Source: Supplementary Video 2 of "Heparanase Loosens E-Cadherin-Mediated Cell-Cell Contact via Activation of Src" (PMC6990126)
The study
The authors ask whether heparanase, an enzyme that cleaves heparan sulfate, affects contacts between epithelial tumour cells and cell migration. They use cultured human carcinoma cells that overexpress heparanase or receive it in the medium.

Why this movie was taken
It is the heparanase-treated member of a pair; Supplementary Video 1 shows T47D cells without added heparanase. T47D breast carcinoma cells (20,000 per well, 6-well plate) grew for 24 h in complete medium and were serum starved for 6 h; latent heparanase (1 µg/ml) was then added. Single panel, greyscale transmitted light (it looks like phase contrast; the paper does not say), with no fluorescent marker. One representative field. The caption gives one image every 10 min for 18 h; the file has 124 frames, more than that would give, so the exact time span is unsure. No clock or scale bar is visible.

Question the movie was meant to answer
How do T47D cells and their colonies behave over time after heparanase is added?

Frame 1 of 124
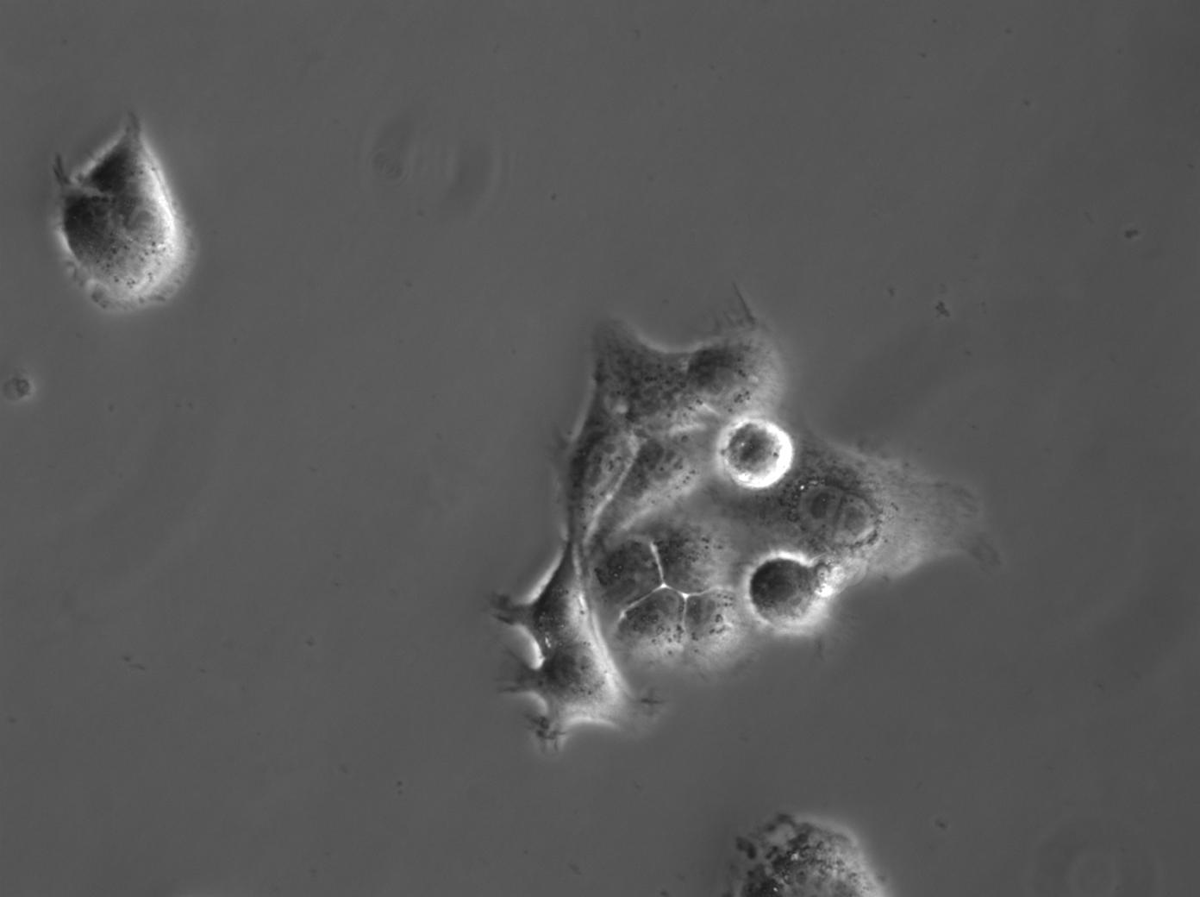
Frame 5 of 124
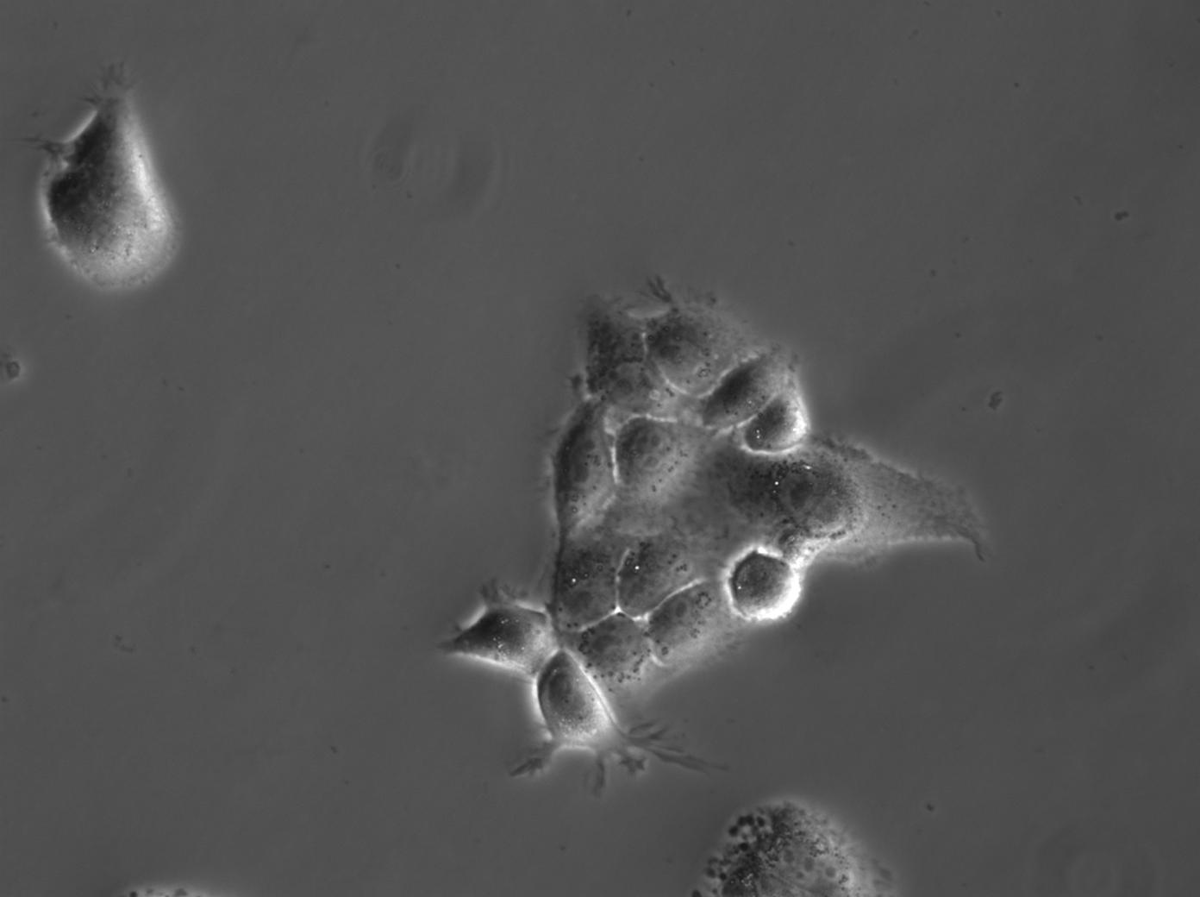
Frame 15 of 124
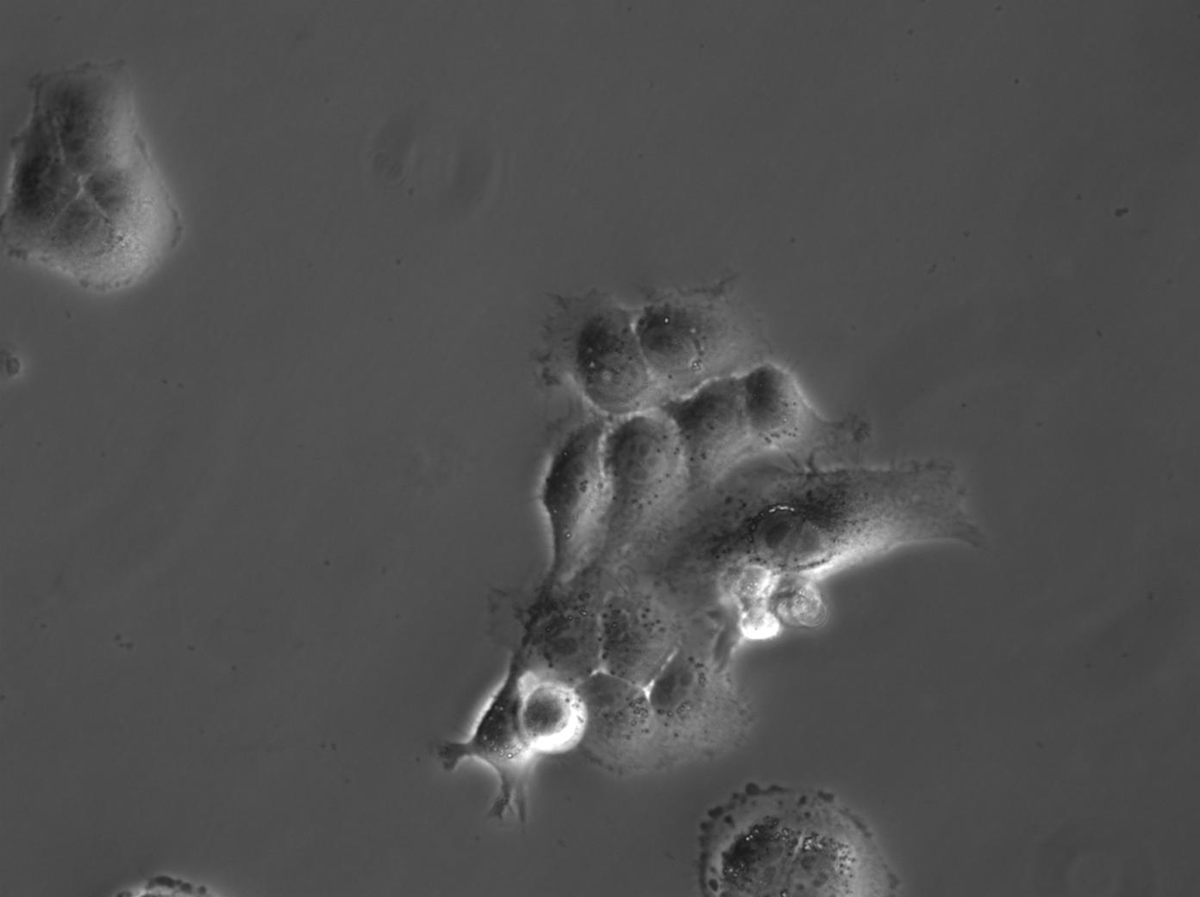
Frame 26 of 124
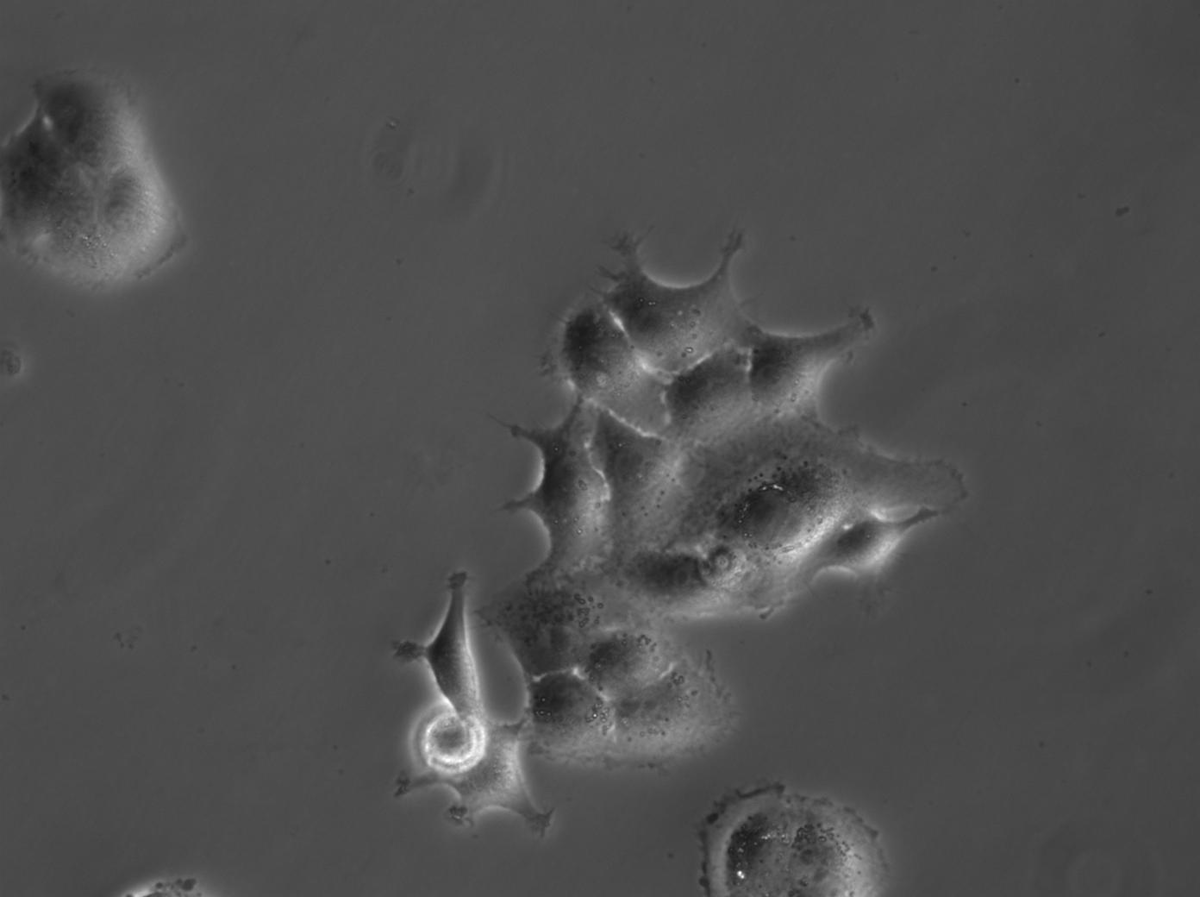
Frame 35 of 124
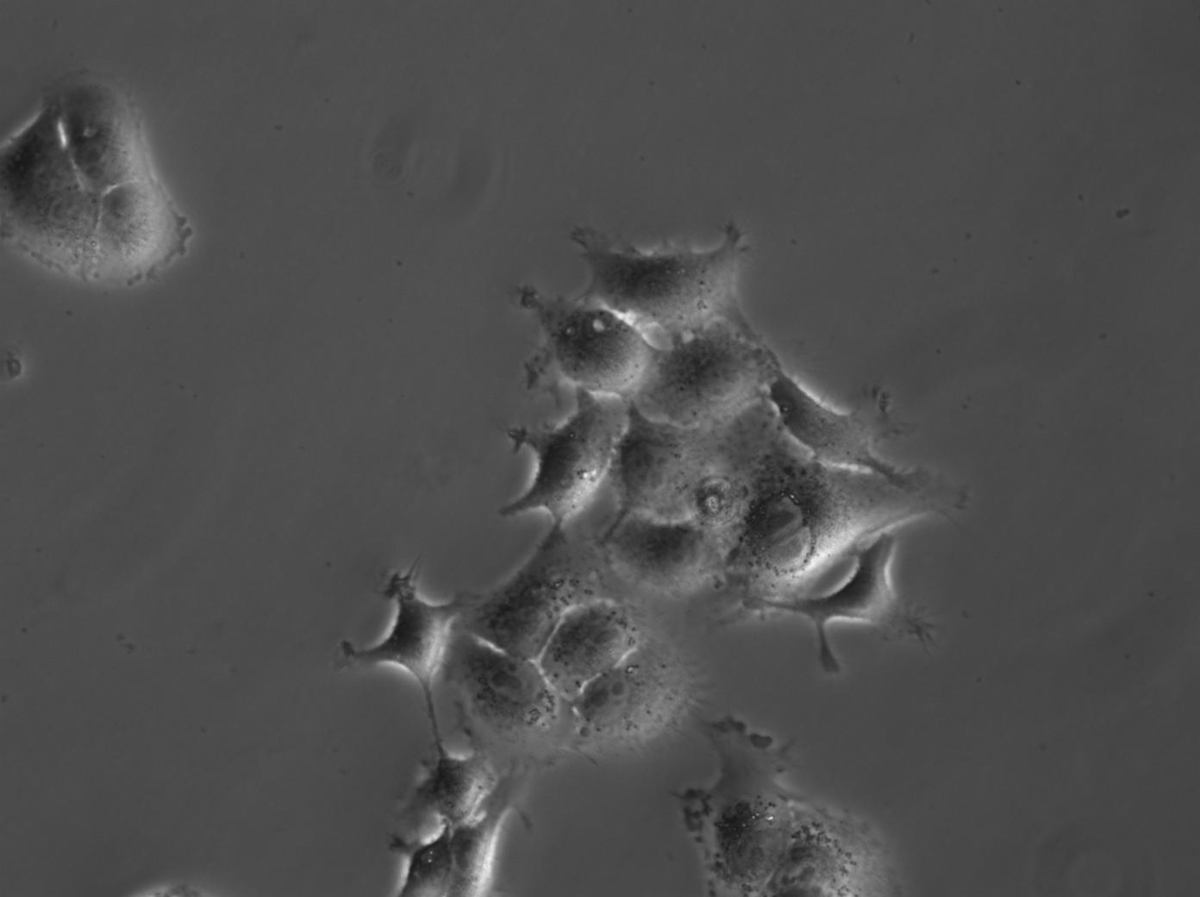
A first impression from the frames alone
The cells that leave the island appear to be recent mitotic daughters, often with a sister left behind. Seen: the haloed cell of frame 1 divides by frame 4, and its outer daughter can plausibly be followed to the outlying cell. The long-rounded cell yields an inner daughter that stays cohesive and an outer one that becomes the spindle-shaped bridging cell (18-50). The tapered cell that moves away comes from the division at 16-19. Cells of the four-cell group, which had not divided, stay joined until 94. Inference: rounding strips adhesions, and an edge daughter that respreads facing free space may become migratory before it rebuilds junctions. Apparent scattering would then depend partly on division at the edge. The upper-flank daughters of 72-90 stay cohesive, so division alone is not sufficient.

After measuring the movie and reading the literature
Do departing tumour cells follow edge cell divisions?
In one heparanase-treated island of breast tumour cells, four of the five cells that left were daughters of edge divisions seen in the movie, but one left before dividing, one lost its last link only about 110 frames after birth as its sister rounded up, and most edge divisions released no cell.

The first reader proposed that cells leaving the heparanase-treated T47D island are fresh daughters of edge divisions, often leaving a sister behind. The tests that would settle this, blocking mitotic entry and scoring more treated fields, cannot be run here, and the counts available do not show that division drives departure.

The lineages themselves are largely right. Five cells leave in three departures, and four of the five are daughters of divisions in the movie. The haloed cell of frame 1 divides at 2-3, and its outer daughter can be followed to the outlying cell on the right. The long-rounded cell divides at 14-17; one daughter stays, the other joins the lower-right group by 46-50. The tapered cell comes from the division near 16.

Two parts fail. On the left, a dividing cell and an undivided partner leave together at 16-18, and no sister of theirs stays; the partner divides only at 31. Both were star-shaped and poorly attached before either rounded. On the right, the daughter is not recent when it lets go. Its link holds in all 68 measured frames from 44 to 111, then falls to background at 113-114 as its sister rounds for mitosis. That gap is brief: some link is measured again from 115.

Edge division is not enough. In the treated island 3 of 9 edge divisions release a daughter, and the other six release none, some with short follow-up. In the untreated movie it is 0 of about 8, and two measured untreated pairs stay firmly joined through rounding. Neither comparison separates the ideas (p=0.21; against undivided edge cells, p=0.58).

My reading is inferred: contacts at this edge are weak first, and a division at the contact, sometimes the neighbour's, removes the last link. Two of three departures fit. One does not, and on the left the neighbour had been round for about eight frames before release. Coincidence is nearly as likely. There is no junction marker, and the role of heparanase in these events is untested.

The paper reports migration out of colonies but no division or lineage analysis in its text, figures or supplement. Newborn cells are known to disperse in skin mesenchyme, and cells detach during abnormal mitosis in zebrafish. Mitotic cells in culture strengthen adhesion to neighbours, which counts against simple stripping of junctions. What is left as new is two events in one field.

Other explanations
1. First reader's version, about 15%: a new edge daughter becomes migratory before it rebuilds junctions. For: 4 of 5 departing cells are daughters; B's outer daughter forms no firm flat contact at first; L2's daughters are free from birth. Against: A is lost about 110 frames late after regaining contact; L1 leaves undivided; 6 of 9 treated and all of about 8 untreated edge divisions release nothing.
2. Coincidence, about 35%: most cells here divide during the movie, so a departing cell will often be a daughter; edge position and loose adhesion suffice. For: p=0.58 against undivided edge cells; one departure has no dividing neighbour. Against: timing at 16-18 and 112-114.
3. Time effect, about 5% as sole cause: divisions that release cells all end by frame 17 (3 of 3 against 0 of 6, p=0.012, a cut chosen after seeing the data). Unequal follow-up, or a fading response, could give this.
4. Artefact or tracking error: not for A to C within the tracked frames; possible for the lower-left cell after it leaves the field.

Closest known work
Nearest, PMC10553821 (opened): embryonic skin mesenchymal cells separate at cytokinesis, then migrate fast for 180 min. Same: newborn cells disperse. Differs: mesenchyme, and prompt; A's link here is lost about 110 frames after birth.
PMC10964716 (opened): cells detach during mitosis in zebrafish mastl mutants. Same: detachment at mitosis. Differs: abnormal mitosis, embryo, the dividing cell detaches.
PMC10104879 (opened): mitotic cells weaken matrix adhesion but strengthen adhesion to neighbours. This counts against rounding simply stripping cell-cell junctions, and so also against my reading.
PMC6990126 (source, opened): same cells and treatment, outward migration, no division analysis.
PMC7614879 (abstract only): oncogenic Ras alters rounding and respreading.
No heparanase paper on division-linked departure appeared in one search. Left as new: two events in one epithelial tumour island where a cell loses its link as a neighbour goes through mitosis.

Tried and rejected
Island segmentation by local texture: a check returned no output, a check merged haloes and thin stalks, so it could not time separations. Replaced by a weakest-link measure between hand-placed points; it cannot tell a junction from a fibre, halo or lamella, so values above background do not prove adhesion. It did not show a full break for L, and showed only a two-frame gap for A. Counts of edge divisions are by eye and too few. Searches on gastrulation EMT and HGF scattering gave no closer match.

